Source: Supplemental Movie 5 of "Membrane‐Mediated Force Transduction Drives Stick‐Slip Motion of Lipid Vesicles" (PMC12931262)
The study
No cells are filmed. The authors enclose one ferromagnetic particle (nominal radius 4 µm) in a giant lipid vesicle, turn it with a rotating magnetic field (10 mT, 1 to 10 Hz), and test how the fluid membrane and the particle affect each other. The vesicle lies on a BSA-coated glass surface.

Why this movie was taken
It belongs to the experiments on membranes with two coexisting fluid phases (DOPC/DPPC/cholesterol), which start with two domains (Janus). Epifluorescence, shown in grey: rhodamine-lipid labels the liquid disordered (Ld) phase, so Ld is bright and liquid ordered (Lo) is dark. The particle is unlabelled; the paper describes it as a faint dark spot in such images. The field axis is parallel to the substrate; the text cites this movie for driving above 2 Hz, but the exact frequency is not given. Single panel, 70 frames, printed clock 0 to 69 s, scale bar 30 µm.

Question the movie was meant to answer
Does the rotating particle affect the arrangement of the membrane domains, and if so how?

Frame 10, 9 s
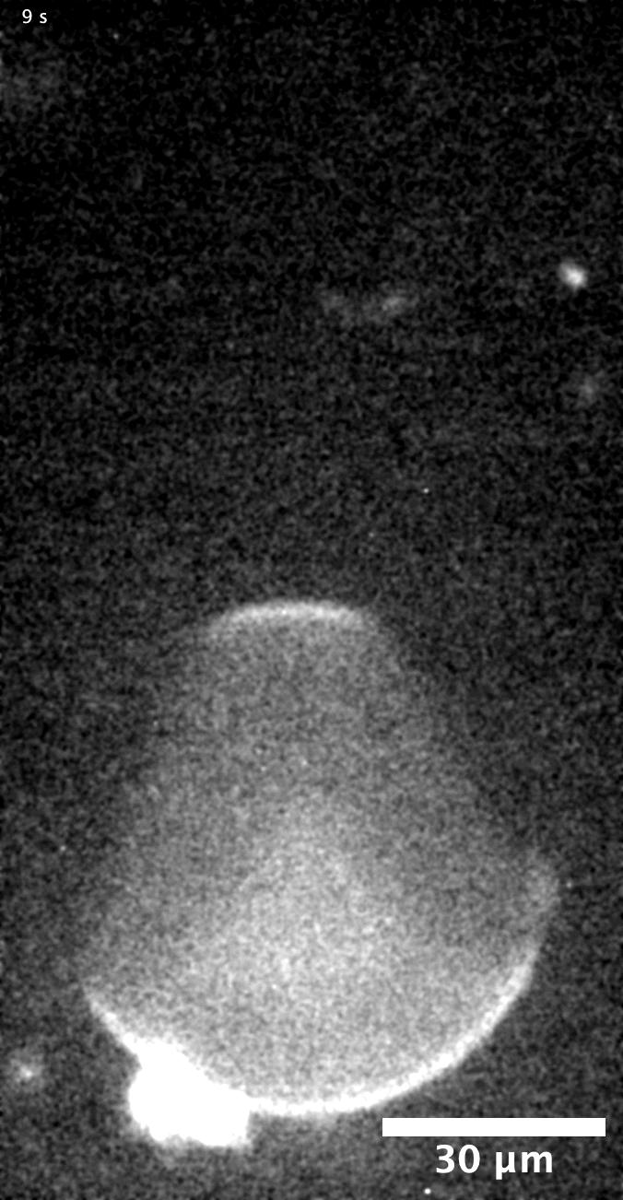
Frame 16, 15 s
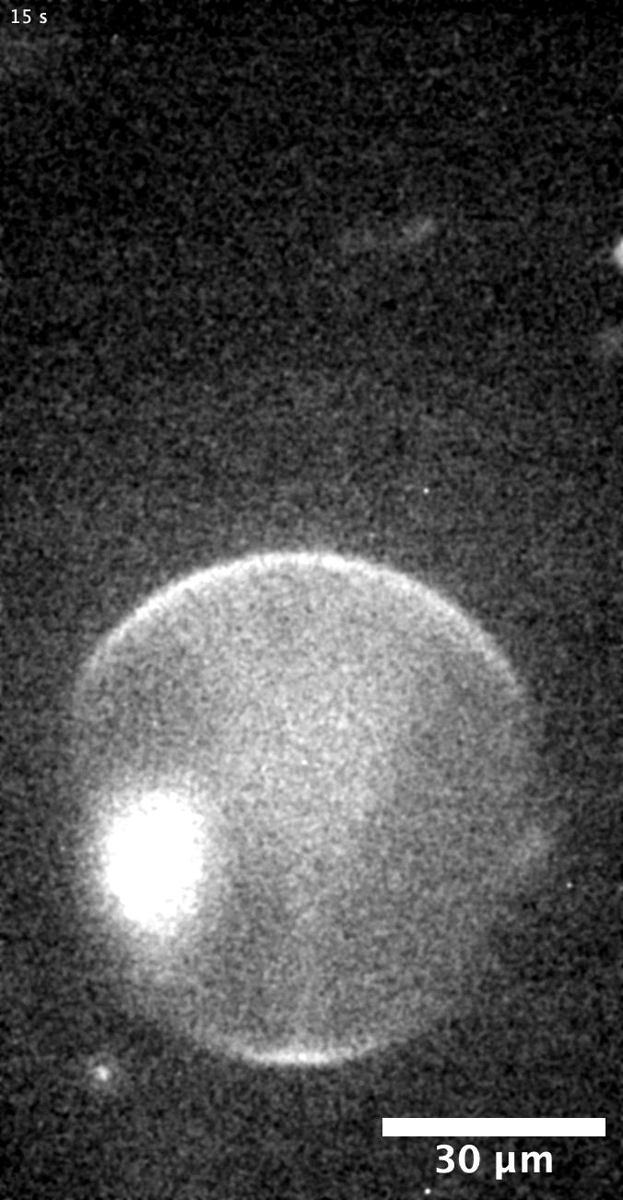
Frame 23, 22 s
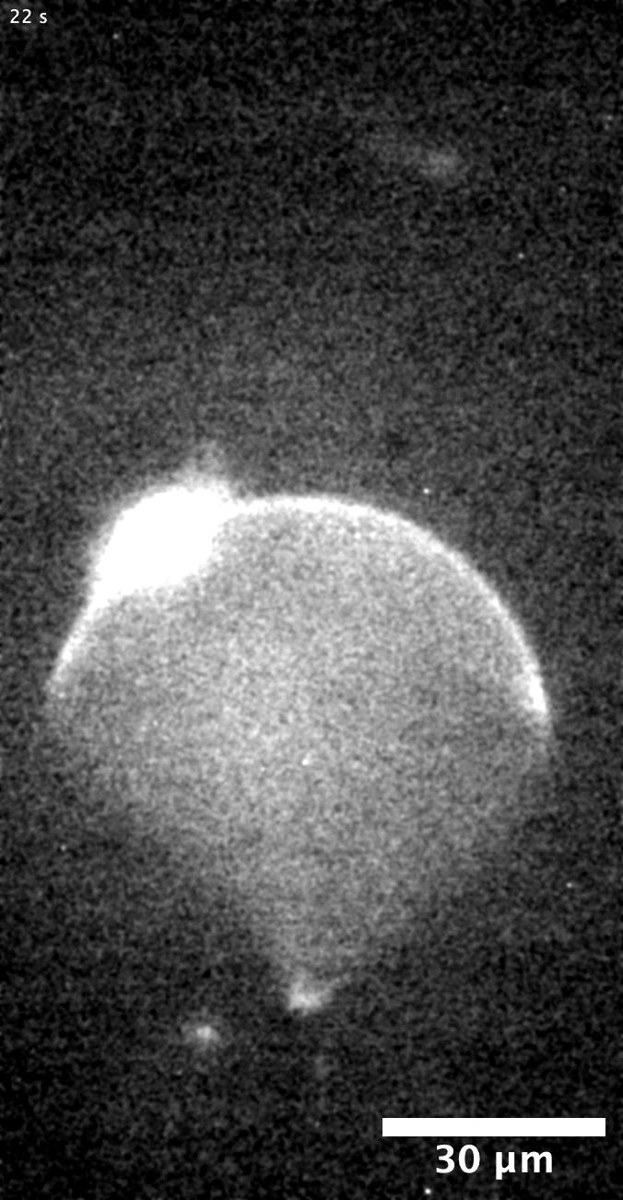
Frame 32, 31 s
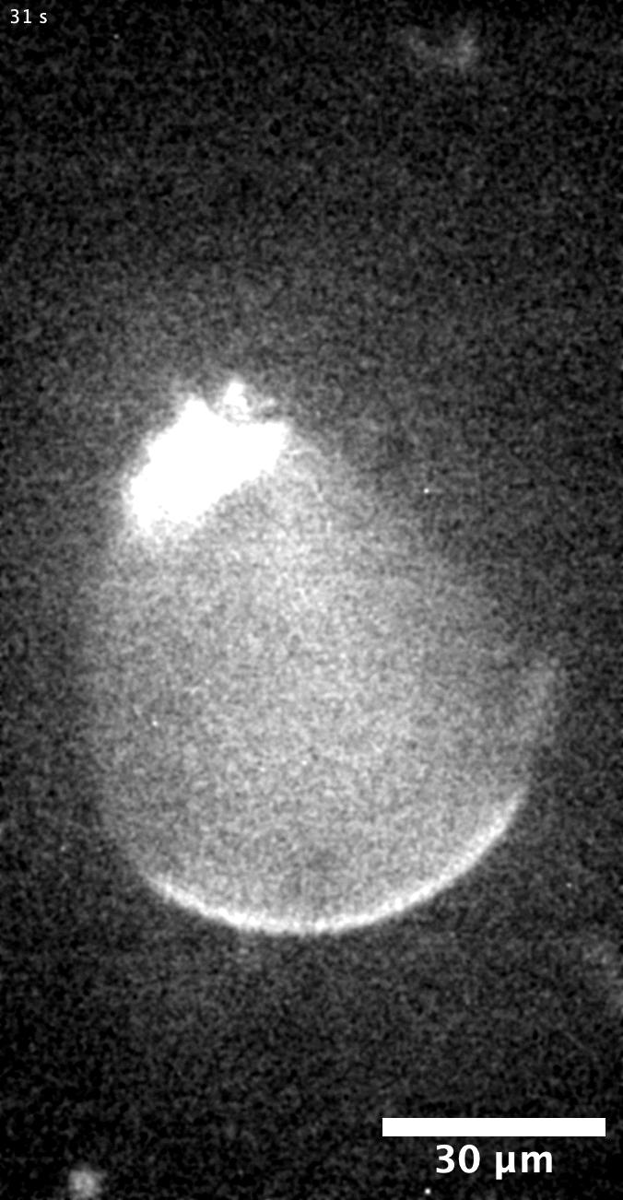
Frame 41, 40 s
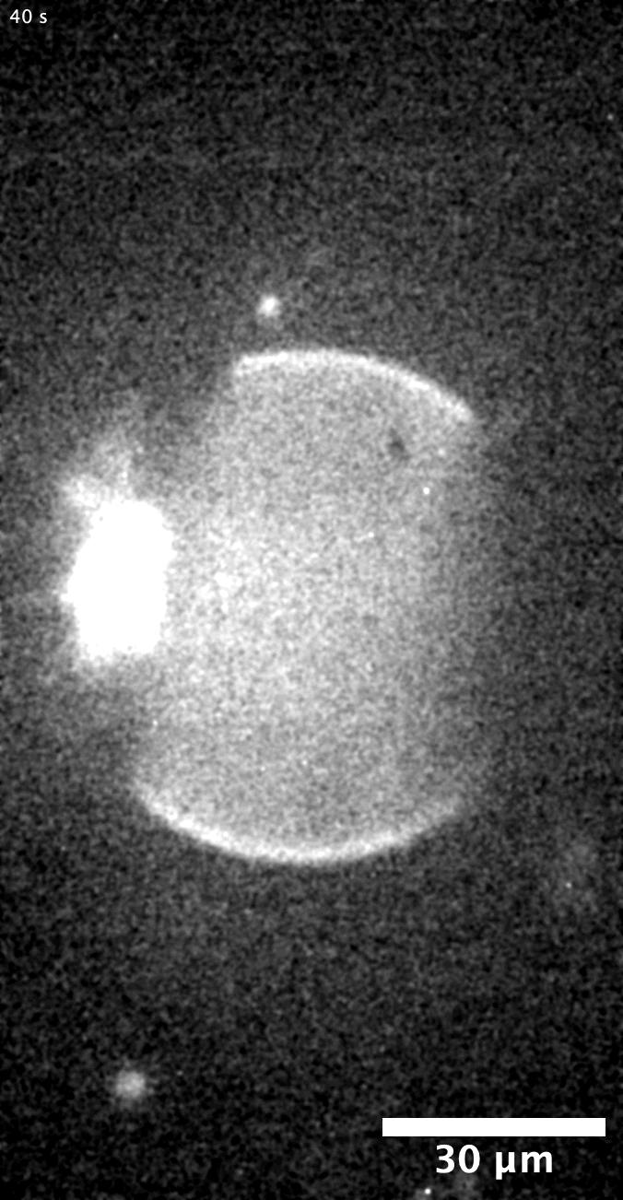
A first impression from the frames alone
Candidate time window for Ld closing into a ring and dividing Lo. Seen: the upper rim has no bright Ld until about 5 s, then carries a small Ld patch, a needle at 7 s and a broad arc at 9 s. About half a turn later the lower rim shows a wide arc (17 s), an extremely thin faint strand (19 s), a flare (21 s), a thin tip (22-23 s) and a broad arc (25 s). Later passes of the waist are much wider. Inference: the stretch that should have been Lo-only before the first patch is the part passing the lower pole near 19 s, where only a faint thread is seen. The Ld tongue may have reached the far side of the Ld domain between about 4 and 19 s, cutting one Lo domain into two; the thread would be the young bridge, which then widened. This would be a flow-driven topological change from Janus to a belt with two Lo caps.

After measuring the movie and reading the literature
Driven particle draws membrane domain into belt
In one filmed vesicle, within about fifteen seconds of the start of motion, the bright membrane phase appears as a thread about 3 µm wide and then as a broad band at places on the rim where it was missing, which fits the belt formation and domain splitting that the paper itself reports; when the ring actually closed could not be tested.

When the particle inside a two-phase vesicle is driven, does the bright Ld phase merely turn, or does it grow around the vesicle and cut the dark Lo phase in two? The reader proposed the second, between about 4 and 19 s. The decisive test, a stack that counts Lo domains before and after, cannot be made from this single-plane movie. What follows concerns one vesicle.

The sequence is real. The upper pole has no detectable Ld in 6 of 6 frames at 0-5 s and has it in 64 of 64 afterwards. It begins as a needle 2-3 µm wide at 6-8 s and is a 43-degree arc at 9 s. The reader's patch at 5 s is visible by eye but just fails the filter. At the lower pole a 53-degree arc at 15 s thins to a thread about 3 µm wide in 3 frames (18-20 s), flares, narrows, then widens to 99 degrees by 29 s. Pasting the thread into the earlier upper pole is detected in 9 of 9 trials, one narrowly.

At rest at the end, Ld lies at both poles with dark sides left and right, a belt rather than a turned hemisphere. The 1 Hz movie ends with one straight boundary; the 5 Hz movie shows the mirror case, an Lo belt. A change from Janus to belt is well supported.

The closing time is not. The aggregate reaches about half a turn near 19-20 s, as the reader's argument needs, but these membranes flow in vortices, so one off-equator mark cannot label the equator. The lower pole was never empty (70 of 70 frames), so no gap is seen to close. Movie 4 shows separate Ld patches on the rim, so a spot at the pole need not be a ring. The thread does continue inward in projection. I give 55% to closure within 5-25 s and 35% to the thread being the new bridge.

The paper already reports the result: three domains by splitting, citing this movie, a closing-tongue schematic, an Ld belt in Fig. 5, and a caption of domain rupture with an Ld road at 10 Hz. Its phase diagram of 70 vesicles shows roads at nearly all 10 Hz points. The nearest other paper read concerns stripes in monolayers by a different cause. What remains is finer timing and a width in one vesicle, so the score is low.

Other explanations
1. The lower thread is the neck or free tip of the tongue coming round, or a detached Ld piece; closure came later. For: the upper order (needle 6-8 s, broad from 9 s) resembles the lower (flare 21 s, neck 22-23 s, broad from 24 s); Movie 4 shows separate Ld patches on the rim. Against: the thread precedes the flare, follows the 16-17 s arc with no empty frame, and continues inward. About 40%.
2. A thin Ld bridge existed before driving. For: only the focal-plane rim can be checked, and the lower pole already had Ld at 0 s. Against: 6 of 6 empty upper-pole frames with the pasted-thread control; the paper says these vesicles start as Janus. About 10%.
3. Only reorientation of an intact Janus cap. Against: Ld at both poles with dark sides at rest; Movie 3 at 1 Hz gives one straight boundary instead. Under 5%.
4. Focus change or glow. For: image appearance changes between 4 and 5 s. Against: spots sit on the rim in 3 of 3 frames at each pole while flanks stay near background. Under 5%.
5. Lo still connected by a narrow strip at the end. Not testable in one plane; about 20%.

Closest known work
PMC12931262 (source, opened): same movie, same Janus-to-three-domain change and same splitting conclusion. What is left is only the frame-by-frame window and the thread width. PMC8986108 (passages read): lipid monolayers whose semicircular domains become stripes over an hour through dipole repulsion and low line tension; same in that compact domains become stripes, different in system, cause and time, and no driven particle. PMC11811682 (not opened, abstract only): Lo/Ld domains positioned in vesicles by microfluidic confinement. Five searches gave no other particle-driven belt; they cover openly licensed titles and abstracts only.

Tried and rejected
Unrolling the surface by aggregate phase: used only as rough timing, because the membrane flows non-rigidly. The kymograph alone could not settle thin threads; a spot filter with background null, Lo-flank and pasted-thread controls was added. The first pole profile picked wrong radii in frames 1-4 and is replaced there by a check. The 5 s upper patch failed the filter (17.4 against 17.8). Movie 4 as a clean repeat of a thread: rejected, since its phases are exchanged and several frames are repeated. The inward-continuity test shows that thread and body join in projection, not in the membrane. Counting Lo domains was not possible.

